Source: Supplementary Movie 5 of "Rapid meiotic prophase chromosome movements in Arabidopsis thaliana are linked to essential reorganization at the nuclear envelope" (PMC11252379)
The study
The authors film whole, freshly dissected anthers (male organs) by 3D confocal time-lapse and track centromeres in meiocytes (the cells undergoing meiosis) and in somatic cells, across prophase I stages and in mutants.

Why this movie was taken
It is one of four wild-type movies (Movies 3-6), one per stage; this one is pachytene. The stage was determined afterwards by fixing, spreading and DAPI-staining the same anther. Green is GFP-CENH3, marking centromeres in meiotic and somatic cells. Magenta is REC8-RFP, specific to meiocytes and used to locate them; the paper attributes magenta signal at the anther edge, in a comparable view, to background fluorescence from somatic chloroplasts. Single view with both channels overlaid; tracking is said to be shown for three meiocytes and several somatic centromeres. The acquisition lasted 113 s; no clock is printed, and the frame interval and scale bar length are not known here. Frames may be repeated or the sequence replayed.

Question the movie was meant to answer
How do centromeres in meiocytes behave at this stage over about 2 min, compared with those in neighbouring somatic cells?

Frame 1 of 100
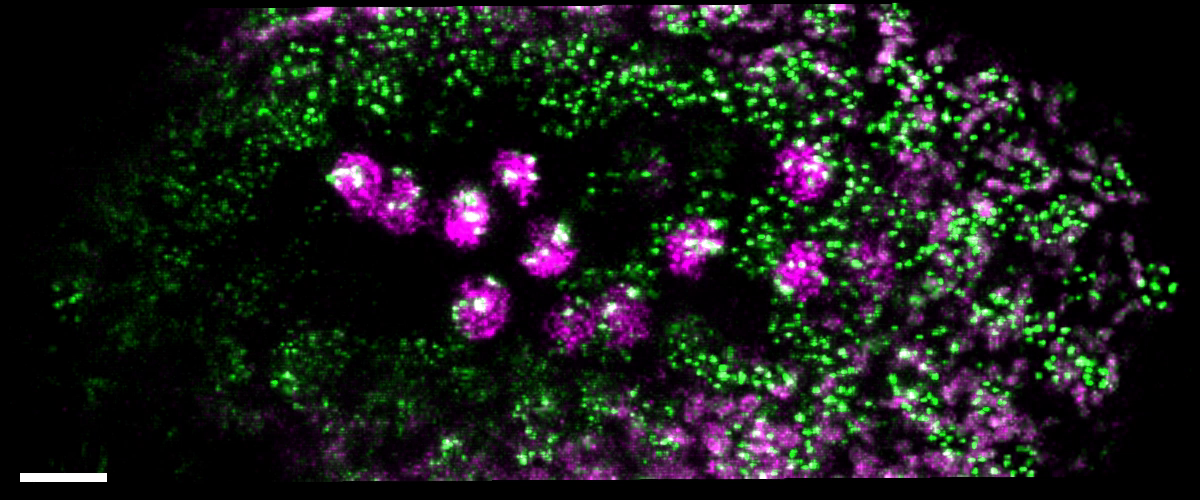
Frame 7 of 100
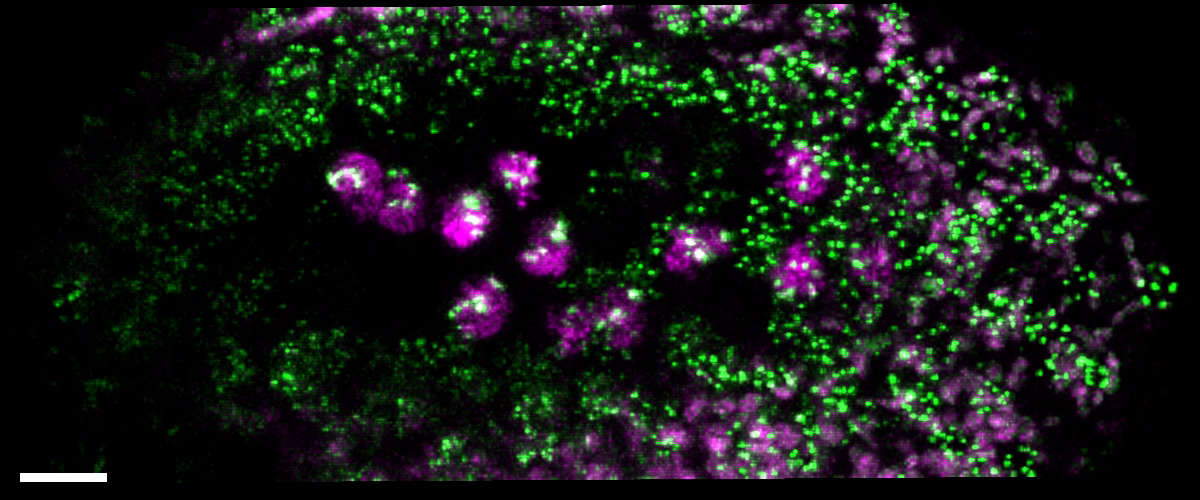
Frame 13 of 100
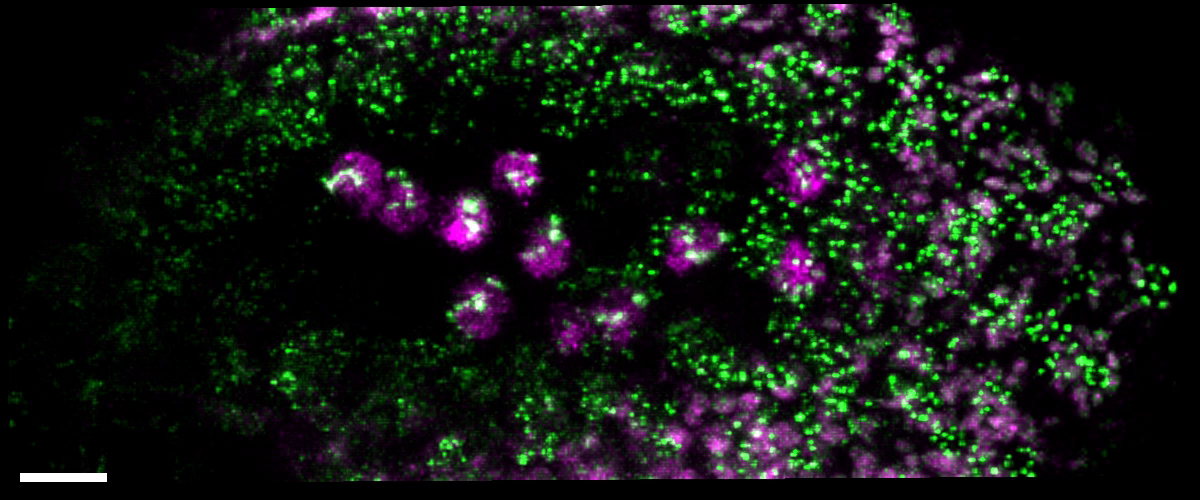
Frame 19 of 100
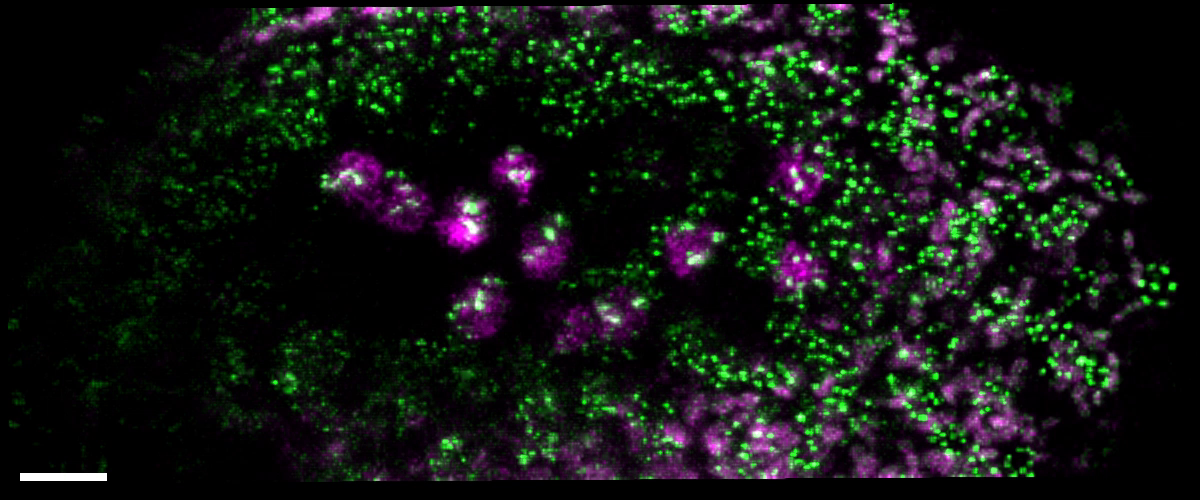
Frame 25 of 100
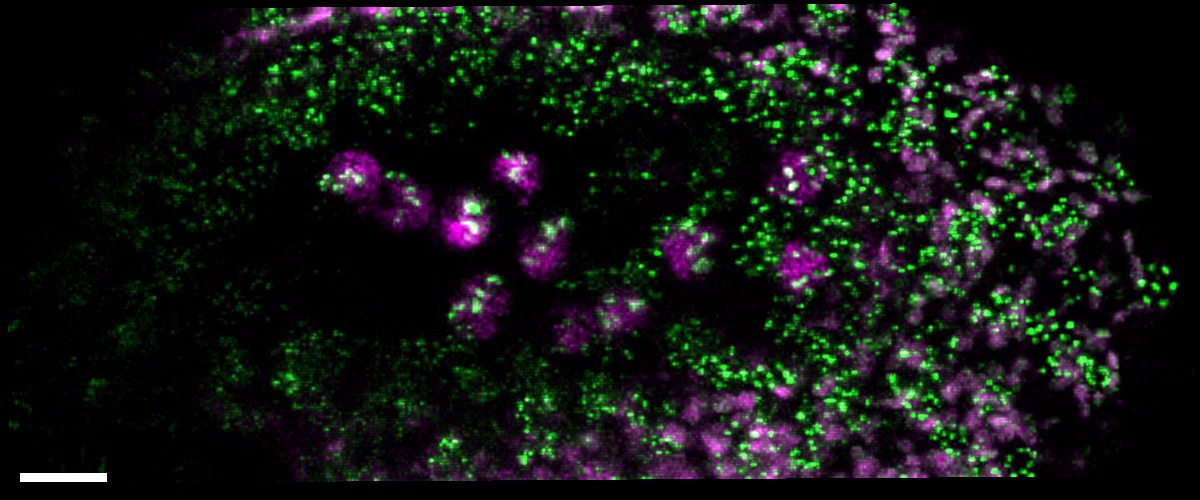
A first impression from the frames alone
One meiocyte stays nearly immobile among moving neighbours, with intense REC8 on the side away from its centromeres, and starts to change only in the last images. Seen: two large CENH3 patches stay stacked on one side through about frame 42, while the REC8-brightest part of the nucleus lies on the other side with little bright CENH3. Neighbours only a nuclear diameter or two away rearrange in almost every image. At frames 44-48 the upper patch narrows and breaks up, so the quiet state may be ending. Inference: this could be a cell with a different substage, a nucleus with centromeres clustered and chromatin compacted to one side, a cell whose motility is temporarily off, or a damaged cell. The coincidence of strong REC8, few large CENH3 patches and low mobility suggests that chromatin state and movement may be linked cell by cell. One cell cannot establish this.

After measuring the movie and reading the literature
One slow nucleus, briefly still, among moving neighbours
In one live plant anther, 1 of 11 measured pollen-mother-cell nuclei, the one with the brightest chromosome-axis label, kept its centromeres almost still for about 50 seconds, but it moved before and after, and slow random motion of its few large centromere patches could produce this without a special paused state.

During pachytene, Arabidopsis centromeres move rapidly about the nucleus. The first reader singled out a bright meiocyte that seemed nearly immobile until the last images, with REC8 strongest away from its centromeres, and suggested that chromatin state and movement are linked cell by cell.

Two tests the idea needs cannot be passed here. The cell is not among those tracked, so its 3D speed is unknown, and there is no viability marker. The testable part, REC8 brightness against mobility, came out against it: rho -0.41, p=0.21 in 11 nuclei, -0.21 without this cell, and +0.56, p=0.019 in 17 zygotene nuclei.

What is seen is narrower. In 1 of 11 meiocytes, two large CENH3 patches held position for about 53 s: overlap 0.69, against at most 0.38 in the other ten and 0.44-0.62 in somatic tissue. REC8 is brightest in this nucleus and lies opposite the patches, though early red pixels are clipped.

The timing was misread. In the first 27 s the patches moved about 0.85 and 1.2 um, about 0.5 um of it a shift of the whole nucleus; motion returned near the end. From image to image the nucleus moves as much as three neighbours (0.23 against 0.22-0.26 um) and twice as much as somatic nuclei. Only over 53 s is it the slowest meiocyte, 0.45 against 0.61-1.45 um.

Two controls weaken a special paused state. Blurring all nuclei to larger patches narrows the gap, and in one of nine settings another nucleus is higher. Moving this nucleus's own patches as a steady random walk at its measured step gives an equal lull in 22% of runs. Nor does it repeat: 0 of 17 zygotene nuclei, and the one candidate in Movie 1 proved to be a misplaced, almost empty crop. Leptotene and diplotene nuclei score high, as they should.

The best reading, inferred, is a nucleus at the slow end of the normal range whose few large patches make slow motion look like stillness. Early diplotene, damage or a true pause remain possible. In favour of something unusual, the three pachytene tracks the paper plots never stay slow for 50 s.

The paper already shows pachytene tracks as slow as somatic ones and strong speed fluctuations; it does not describe this nucleus. Yeast telomere pauses of 5-15 s are the nearest precedent read elsewhere. The cause is untested, and one cell supports no wider claim.

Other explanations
1. True nucleus-wide pause as a distinct state (about 10%). For: t4-t12 overlap 0.69 against 0.17 before and 0.39 after. Against: random-walk null 22%; no repeat.
2. Different substage, e.g. entering diplotene (about 10%). For: few large patches, overlap like diplotene (0.33-0.74). Against: one-interval shift 0.23 um against diplotene median 0.13 (range 0.07-0.26), so not excluded; anther staged pachytene.
3. Damaged or compacted cell (about 10%). For: brightest, lopsided REC8; dissected tissue, phototoxicity warned of in the paper. Against: rearranges at the end; REC8 area 23 um2, neighbours 15-29. No viability marker.
4. Motion in depth or display effect (about 5%). The view looks like a projection and this cell is untracked; clipping and patch size inflate overlap. It stays slowest over 53 s after normalising for patch size.
5. Chromatin state restrains movement: came out against. REC8 versus mobility rho -0.41, p=0.21, n=11; -0.21, p=0.56 without this cell; zygotene +0.56, p=0.019, n=17; diplotene +0.13, leptotene +0.30, non-significant.

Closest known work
PMC11252379 (source; opened): nearest. Same cells; reports wide speed variation including tracks as slow as somatic ones. Left as new: one untracked nucleus whose visible patches were all quiet together for about 53 s.
PMC8656277 (opened, passages): budding yeast telomeres pause for 5-15 s between rapid moves; differs in organism, single telomere and shorter time.
PMC4263375 (opened by keyword, nothing relevant returned). PMC6096571 (mouse) and PMC6559805 (Arabidopsis live meiosis): search abstracts only.

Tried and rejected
WITHDRAWN: the apparent second lull in Movie 1 (0.63); viewing the crop showed it was off the nucleus and nearly empty. Raw green correlation: favours large, clipped patches. Spot tracking in projection: 34-58 nm/s for all nuclei, below the paper's 100 nm/s, so biased low. Red-channel registration: near zero for some touching nuclei, used loosely. Equivalent shift in Movie 1: mostly at its ceiling of 1.94 um. Slower REC8 bleaching here (0.52 retained against 0.20-0.39): shrank to 0.89 against 0.56-0.89 in later images, so largely clipping. REC8-mobility link: unsupported.

